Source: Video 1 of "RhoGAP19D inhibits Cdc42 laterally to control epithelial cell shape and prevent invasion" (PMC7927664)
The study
The authors ask how activity of the small GTPase Cdc42 is controlled in epithelial cells, using the follicle cells that surround the germline in developing Drosophila egg chambers. They make mutants in candidate Cdc42 GTPase-activating proteins (GAPs), including RhoGAP19D, and examine cell shape and polarity.

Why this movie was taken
To watch living rhogap19d mutant follicle cells alongside wild-type cells in the same epithelium. It is a stage 7 egg chamber, dissected and imaged live in oil on a confocal microscope at room temperature, with a large rhogap19d mutant clone. Green: GFP-aPKC, a polarity protein that marks the apical side of wild-type follicle cells, which faces the germline. Red (called magenta in the caption): nuclear RFP; follicle cells lacking RFP are mutant, those with RFP are not homozygous mutant. Single panel, one frame every 15 s, about 11 min in total. No clock or scale bar is visible in the frames supplied.

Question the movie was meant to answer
How do the shape and behaviour over time of mutant follicle cells compare with those of wild-type cells in the same egg chamber?

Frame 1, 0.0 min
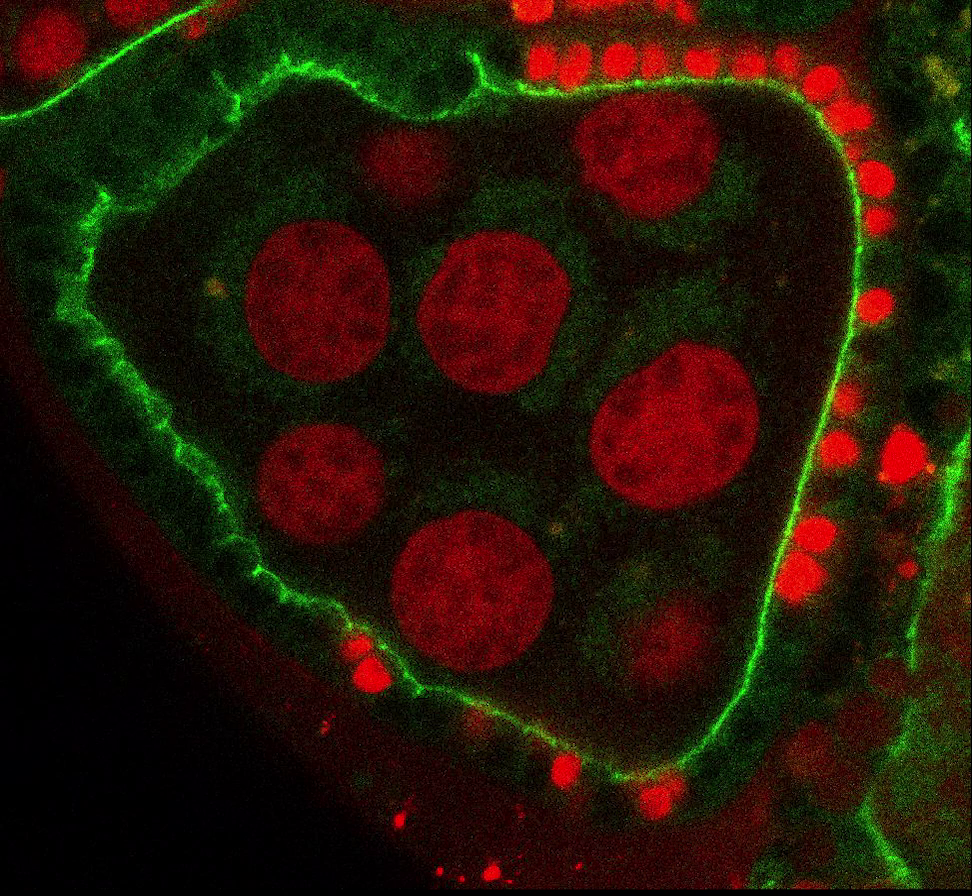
A follicular epithelium one cell thick encloses a germline cyst, whose large, RFP-positive nuclei here belong to polyploid nurse cells. Each follicle cell turns its apical side inward, toward the germline. From other work, active Cdc42 at that surface binds Par-6 and stimulates aPKC, which keeps lateral proteins out of the apical domain and can also influence actomyosin. A GAP speeds GTP hydrolysis and so switches Cdc42 off. If RhoGAP19D does this in these cells, its loss should leave Cdc42 too active, and the mosaic lets mutant and control cells be compared around the same germline.

The two populations already differ. Where follicle cells carry RFP, GFP-aPKC forms a thin, smooth, continuous line, as expected of a flat apical surface. Across the large RFP-negative clone, aPKC still faces the germline, so polarity is not inverted, but the apical surface is scalloped cell by cell. In one part of the clone the layer bulges into the germline, and aPKC-lined clefts run outward between groups of cells. Mutant cells are therefore probably misregulating apical domain size or contractility, and perhaps spreading aPKC laterally. A single frame cannot say whether these deformations are stable or actively moving, nor is Cdc42 activity itself reported.

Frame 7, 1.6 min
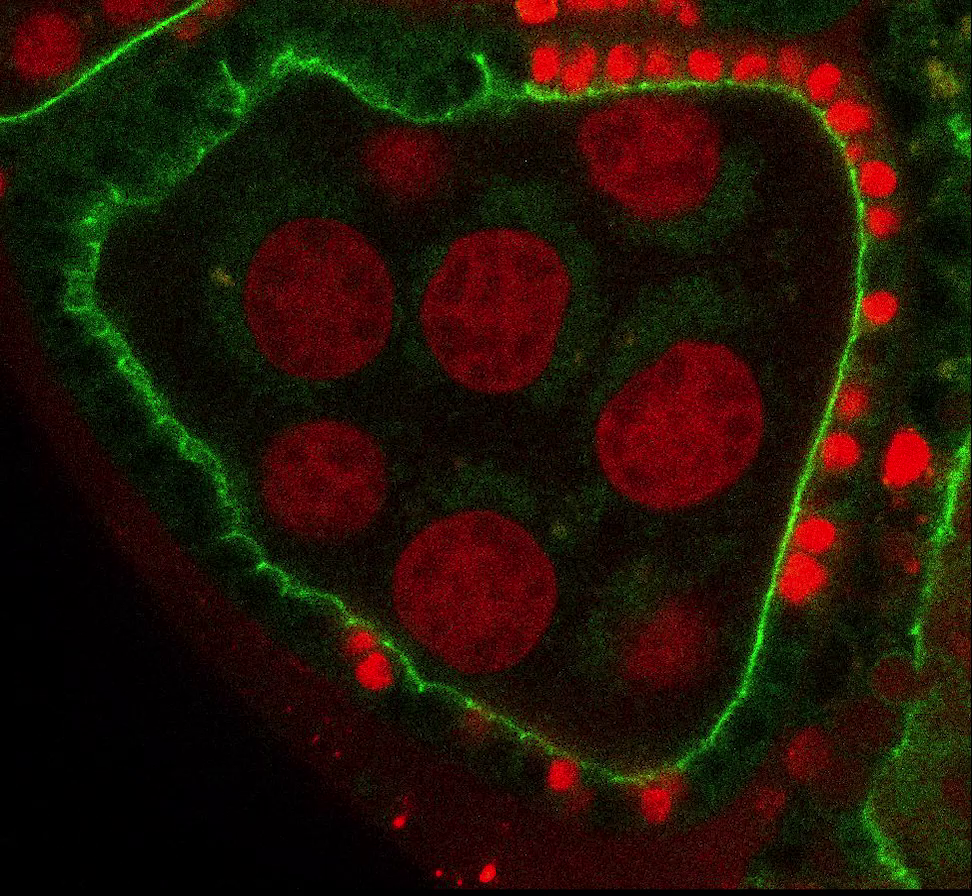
The mutant cells are remodelling their apical surfaces within a minute or two, while their RFP-positive neighbours keep theirs flat. Inside the clone, beside the bulge, the hooked cleft straightens into a longer, clearer aPKC-lined arm whose outer end moves away from the germline by about a third of a control-cell width. The cleft near the clone border loses its small hook by about 0.8 min and stays as a slit of similar depth. At the sharply curved end, the aPKC-rich patch resolves into a cell-sized outline of about the same size, which is probably one mutant cell's apical face seen tilted rather than a new opening. Wild-type aPKC remains a smooth line, and these cells' nuclei keep their neighbours, with only a slight shift.

So at least some mutant deformations are dynamic. Uneven actomyosin tension, on the apical or lateral sides and probably driven by excess active Cdc42, would fit this speed, but myosin is not labelled. Folds tilting through the optical section could account for part of the change, although the nurse-cell nuclei keep their cross-sections, so the sample as a whole has not changed focus.

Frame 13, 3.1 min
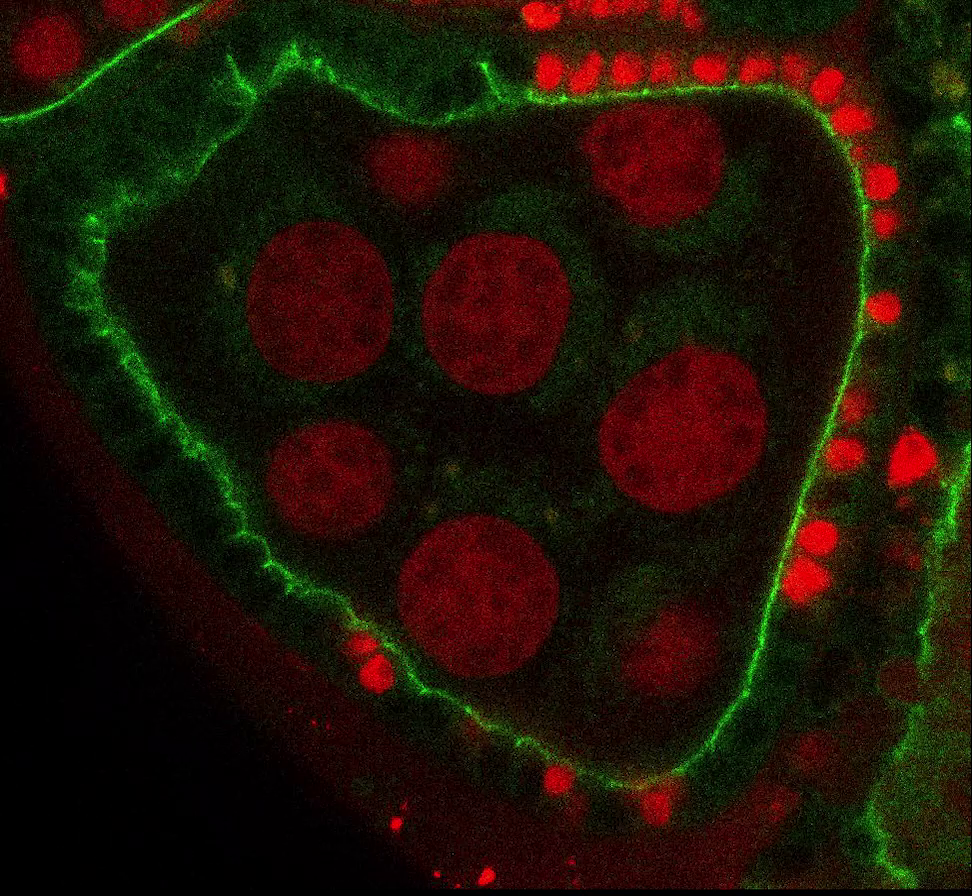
The mutant cells keep drawing parts of their apical surfaces outward, away from the germline, while the bulge itself does not advance. The crest between the two clefts already carried a short outward aPKC peak; this now thickens into a triangle and its tip moves further out. A second compact aPKC spot separates from the line about half a cell width away, on the side toward the clone border. The cleft inside the clone lengthens a little more and becomes a straighter arm, while the one near the clone border stays a simple slit of similar depth. At the curved end, the cell-sized aPKC outline persists but its sides converge, so it becomes more wedge-shaped.

Peaks and spots at this spacing probably mark boundaries where neighbouring apical surfaces dome and the junction between them is pulled outward. Uneven actomyosin tension, apical or lateral and probably downstream of excess Cdc42 activity, would fit; movement through the optical section remains an alternative. The RFP-positive cells around the same germline keep a smooth aPKC line and shift only slightly. That argues against germline pressure alone causing the mutant changes.

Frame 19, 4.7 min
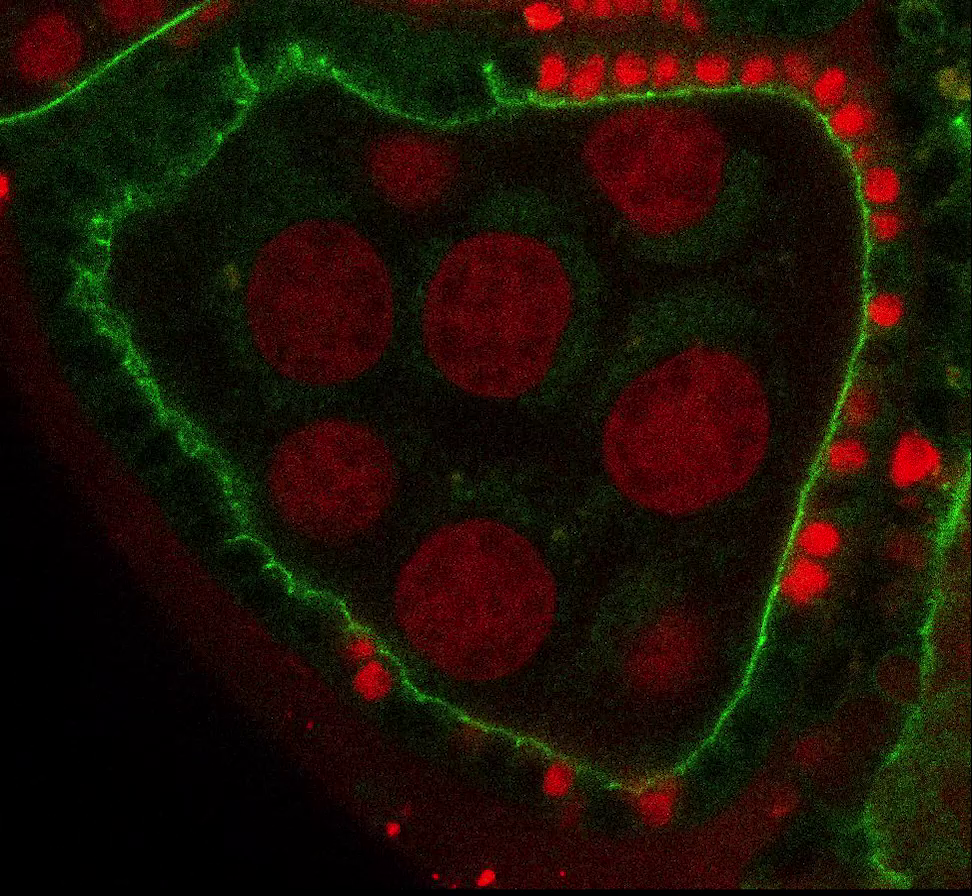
The mutant cells continue to deform locally, most clearly at the cleft inside the clone. Its outer end moves a further quarter of a control-cell width away from the germline, partly because the whole fold rides outward. Near its mouth a short aPKC bar brightens on the side facing the curved end, and an aPKC spot appears about one cell away, so the cell between them now has a more clearly bounded, domed apical surface. On the crest, the outward peak keeps its position but becomes a rounder, brighter knob, and the line beside it breaks into separate spots. The cell-sized outline at the curved end remains, blurring and clearing again while its edge toward the bulge brightens. Along the opposite flank, one already domed cell briefly shows aPKC extending outward at its edge, around 4.5 min.

Boundaries that are drawn outward between domed cells would suit tension along the lateral sides as well as apical contraction, either probably driven by excess Cdc42 activity. The blurring at the curved end is not good evidence of a pulse, since small tilts of the fold would look the same.

The RFP-positive cells keep a smooth aPKC line and their neighbours, shifting only slightly.

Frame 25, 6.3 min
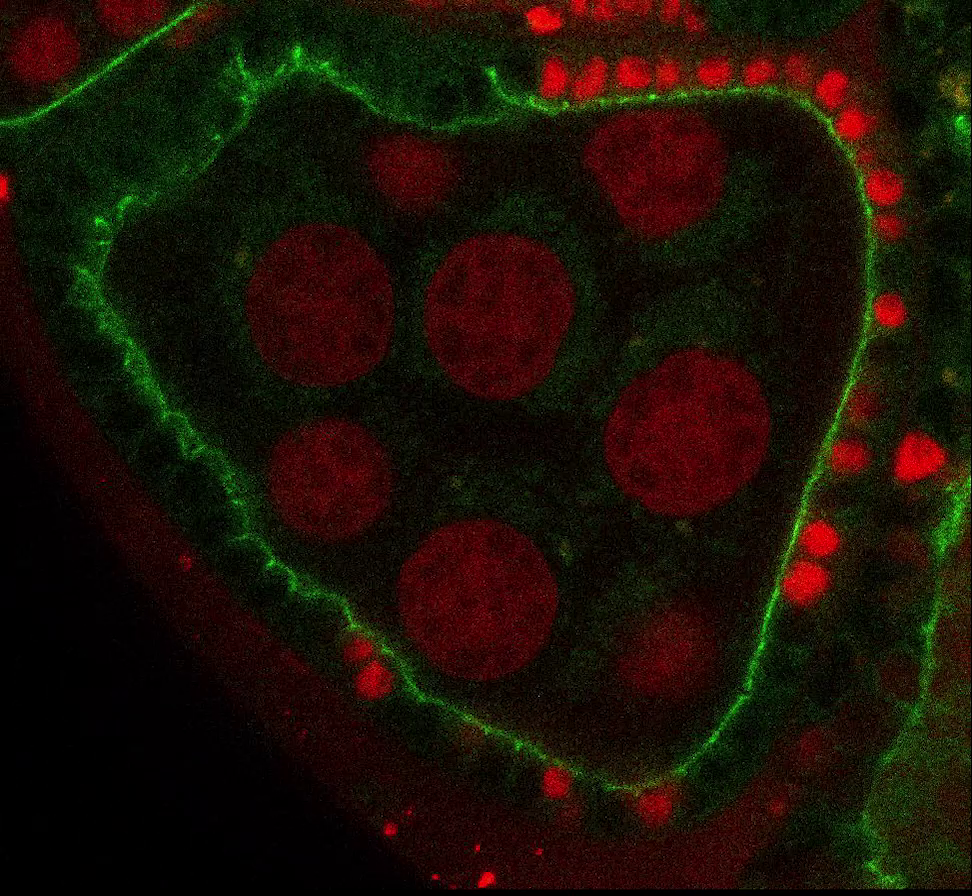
The mutant cells hold the outward peak on the crest and add another aPKC spot beside it. The peak, which stayed in place, narrows into a bright knob on a stalk, and by about 6 min a spot is distinct on the crest's other shoulder, toward the cleft inside the clone. That gives three aPKC marks spaced at a little over half a control-cell width, probably successive cell boundaries. The neighbouring cleft stops lengthening, and its arm looks ragged and partly branched. At the curved end the cell-sized outline fills in for a moment at 6.3 min without changing place. The cleft near the clone border stays about as deep, but in the last frames its wall leans and its mouth slopes more gently toward the control epithelium.

Such persistence suggests sustained tension at particular boundaries, probably downstream of excess Cdc42 activity, more than repeated pulsing. Wild-type follicle cells also pulse apically, for roughly three minutes at a time, though weakly at mid-chamber by stage 7 [PMC5805408], so pulsing alone would not distinguish the mutant. Myosin is unlabelled, and tilting through the optical section could still contribute.

The RFP-positive cells keep a smooth aPKC line; they creep slightly past the nurse-cell nuclei.

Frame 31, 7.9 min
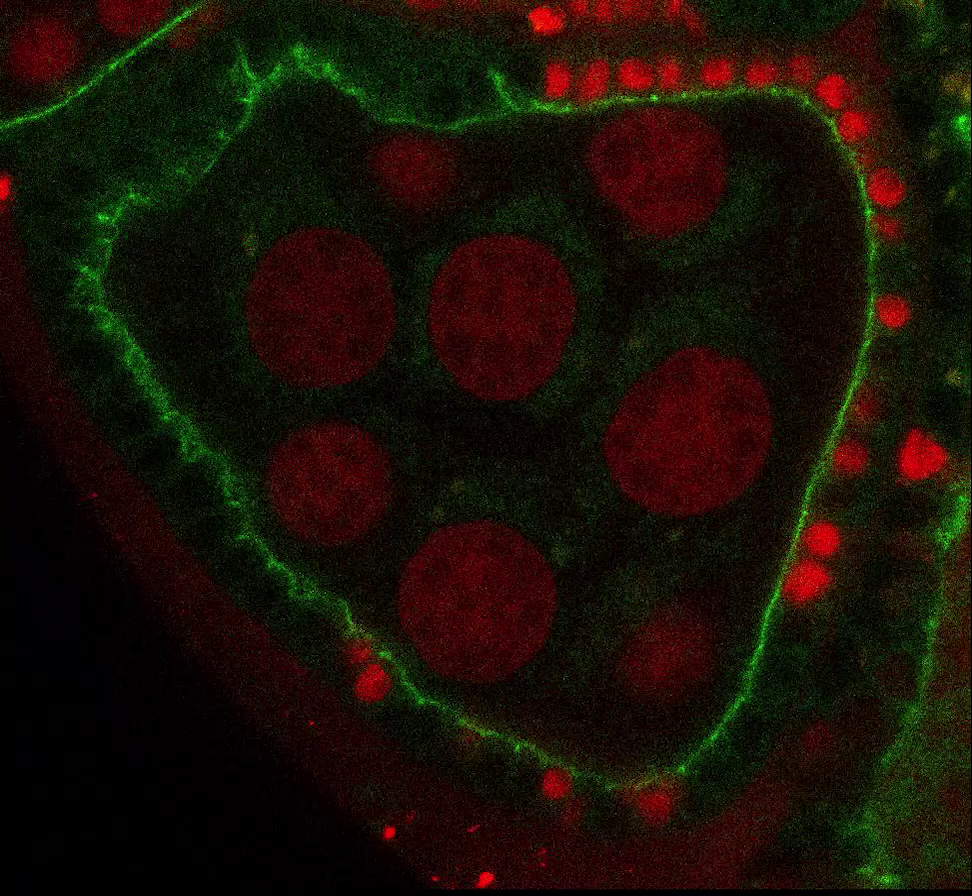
The mutant cells mostly hold the shapes they have, and the cleft near the clone border quickly reverses its last change. Its leaning wall straightens by about 6.8 min and its mouth becomes a sharper notch, while its depth stays similar. Between the clefts, the crest keeps its outward peak and the aPKC spots on both shoulders, joined by thicker, patchy aPKC. Along the opposite flank, the scalloped aPKC band stays about twice as broad as the control line, as it was at the start; individual scallops blur and sharpen without a clear overall change. At the curved end the cell-sized outline is still visible.

A lean that comes and goes within about a minute suggests a shifting balance of tension between the cells on either side of the cleft, probably from uneven actomyosin activity downstream of excess Cdc42. The broad band could mean crumpled apical membrane, some lateral spread of aPKC, or a domed apical surface cut obliquely; this plane cannot separate them. GFP-aPKC is fading steadily in both genotypes, so a loss of crispness is weak evidence of a biological change.

The RFP-positive cells keep a smooth aPKC line and their neighbours, with a slight creep.

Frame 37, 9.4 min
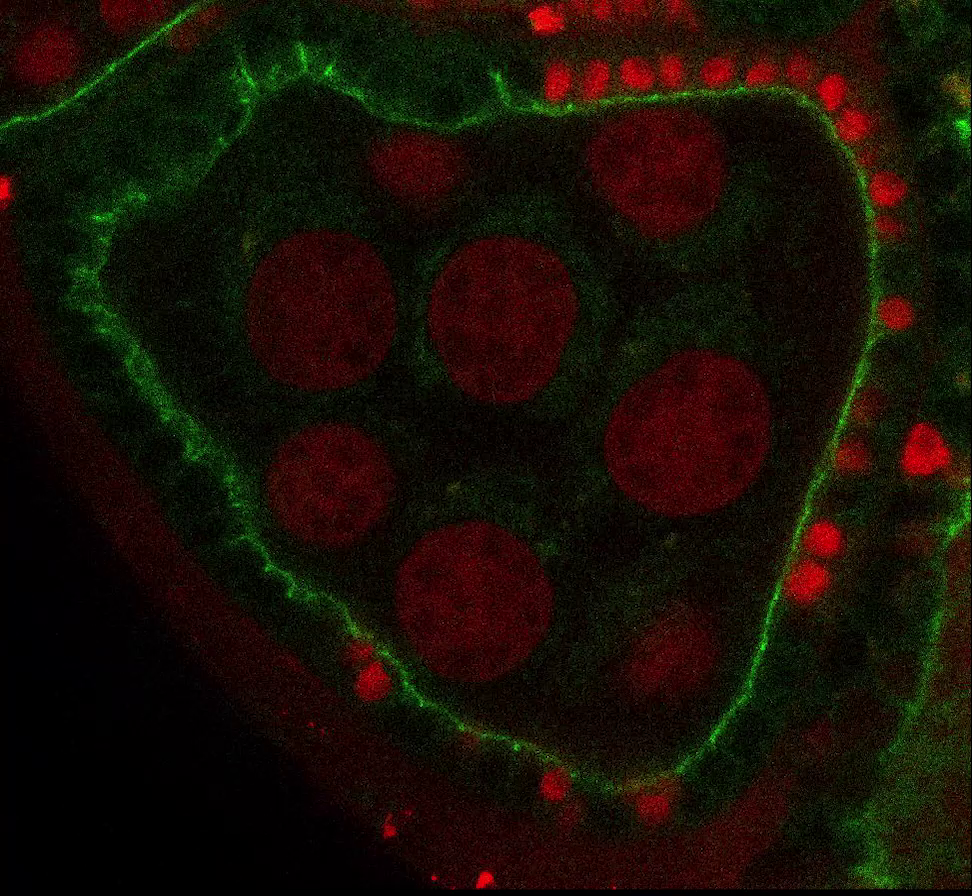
The mutant cells at the crest between the two clefts now draw out aPKC-lined creases between individual cells. The knob on the crest sharpens into a narrow spike from about 8.4 min, with its base drawn in toward the germline, and the spot beside it, on the side toward the clone border, extends into a second, shorter spike by about 9.4 min. They lie about two thirds of a control-cell width apart, so each probably marks a boundary where neighbouring apical surfaces dome and the junction stays outward. At least part of the earlier thickening was therefore probably crumpled or tilted apical membrane, though some lateral aPKC spread is not excluded.

Contraction of the apical surface alone need not explain such creases. Tension along the lateral sides, if excess Cdc42 activates myosin there, could pull boundaries outward or hold them while the apical surfaces between them dome, but neither activity is labelled.

The cleft near the clone border hardly changes, and at the curved end the cell-sized outline is again clear. The RFP-positive cells keep an essentially smooth aPKC line and the same neighbours, with only a slight creep.

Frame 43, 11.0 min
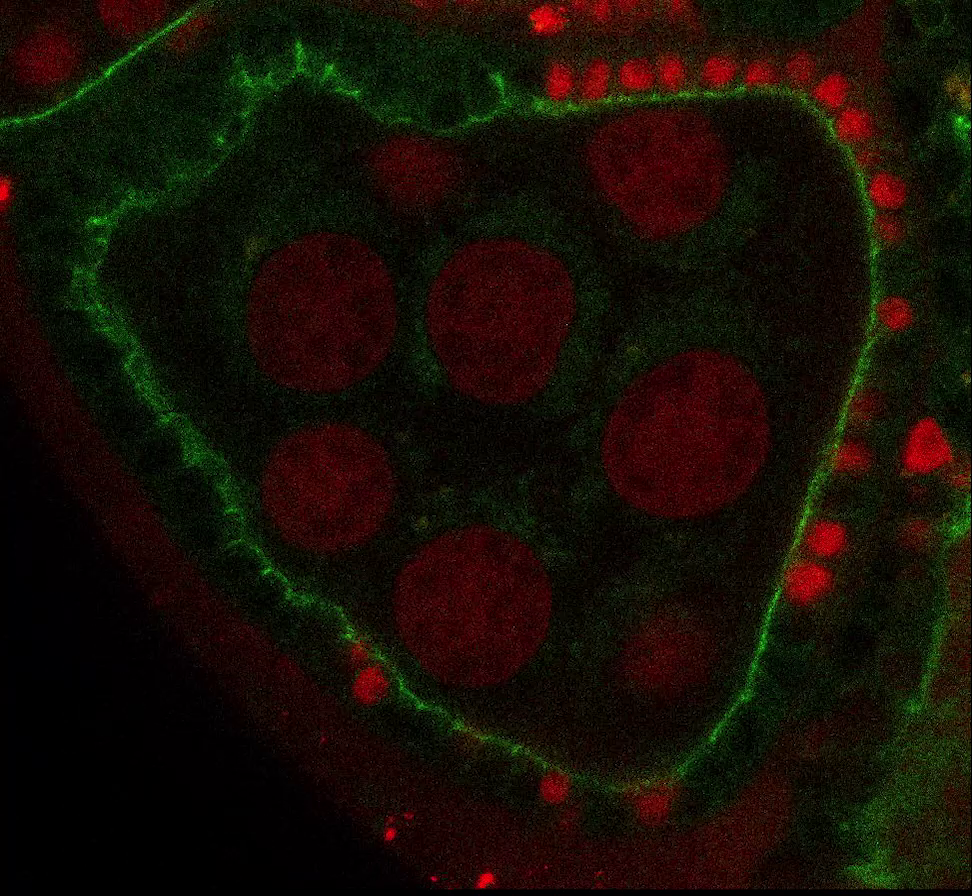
The mutant cells keep the creases between their domed apical surfaces while the neighbouring fold loosens, so the bulge is still being reshaped. The two outward aPKC spikes on the crest last through the interval, the longer one reaching slightly further out, and the shoulder toward the clone border ends in a compact aPKC spot that becomes sharper. The cleft beside the crest loses its long, continuous aPKC outline and becomes patchy and shorter; next to it one cell's apical face is briefly ringed by aPKC near 10.7 min. The cleft near the border keeps its depth, but its mouth bends as the adjoining mutant surface is redrawn.

This mix of holding and release fits tension that varies from one cell boundary to the next, probably from lateral or apical actomyosin downstream of excess Cdc42. Tilting through the plane remains possible, and neither activity was measured.

The RFP-positive cells keep smooth apical aPKC, and the row beside the clone has slid about a quarter of a cell past the germline since the start. Over 11 min the mutant cells deform while retaining aPKC toward the germline, with one crease lengthening by about a third of a cell width and no clear further invagination: their defect appears as unstable, domed apical shape rather than lost polarity.

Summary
Follicle cells turn an aPKC-marked apical surface toward the germline. From other work, active Cdc42 is needed to place Par6-aPKC there [PMC6703713], and GAPs limit where Cdc42 stays active; in *C. elegans* embryos PAC-1, the relative of RhoGAP19D, does so at cell contacts [PMC13015541]. At 0 min, RFP-positive cells had a flat, smooth aPKC line, whereas the RFP-negative clone had scalloped, domed surfaces, a bulge into the germline and two clefts. Mutant surfaces then changed within minutes. The cleft inside the clone lengthened outward until about 4.7 min, became ragged (6.3) and loosened (11.0). A short outward peak on the crest persisted and grew by about a third of a control-cell width, joined by further aPKC spots (3.1, 6.3) and a second spike (9.4). The cleft near the border kept its depth and leaned only briefly (6.3). A cell-sized aPKC outline at the curved end lasted throughout, so its blurring is not evidence of pulsing. There was no clear net inward advance. Lateral tension, probably from Cdc42 acting on actomyosin along lateral sides, or uneven apical contraction could dome the surfaces and hold their boundaries outward. Neither Cdc42 activity nor myosin was visible.

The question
The movie answers the descriptive comparison largely, but the cause only partly. Mutant contours deviate about three times as much as control ones and their aPKC band is nearly twice as broad (0.0 min); they also change more with time (1.6, 4.7, 6.3, 9.4 and 11.0 min), while RFP-positive cells keep a smooth surface. The control row beside the clone slides about a quarter of a cell past the germline, so the layer is not motionless. Both populations retain aPKC toward the germline, so gross polarity survives. Full cell outlines are unmarked, so height and width cannot be measured. Nurse-cell nuclei mostly keep their cross-sections, which argues against a large focus shift, but one plane cannot exclude local tilting. GFP-aPKC fades by about half in both genotypes, so late loss of outline is weak evidence. Completed invasion of the germline is not seen, and one egg chamber does not show reproducibility.

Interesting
1. The deep cleft near the clone border appears to lie between two RFP-negative cells, about one cell inside the border. With a second cleft deeper in the clone, this argues against mismatch between genotypes as the only cause. Moderately uncertain without membranes. Map clefts across many clones with a membrane marker, and compare laser cuts at border and interior junctions.

2. Short RFP-negative stretches among RFP-positive cells look flatter than the large clone. Buckling could therefore depend on clone size, or stiff neighbours could restrain mutant cells. Low confidence, because nuclei may lie out of plane. Compare clone sizes with a membrane marker and full z-stacks.

3. Creases appear about two thirds of a control-cell width apart and one lasts the whole movie, suggesting that individual boundaries sustain tension. Moderate confidence in the pattern, low in the cause. Image myosin, a membrane marker and a Cdc42 sensor in fast z-stacks, then ablate lateral versus apical cortex or reduce Cdc42 effectors. If lateral tension drives the creases, lateral cuts should relax them.

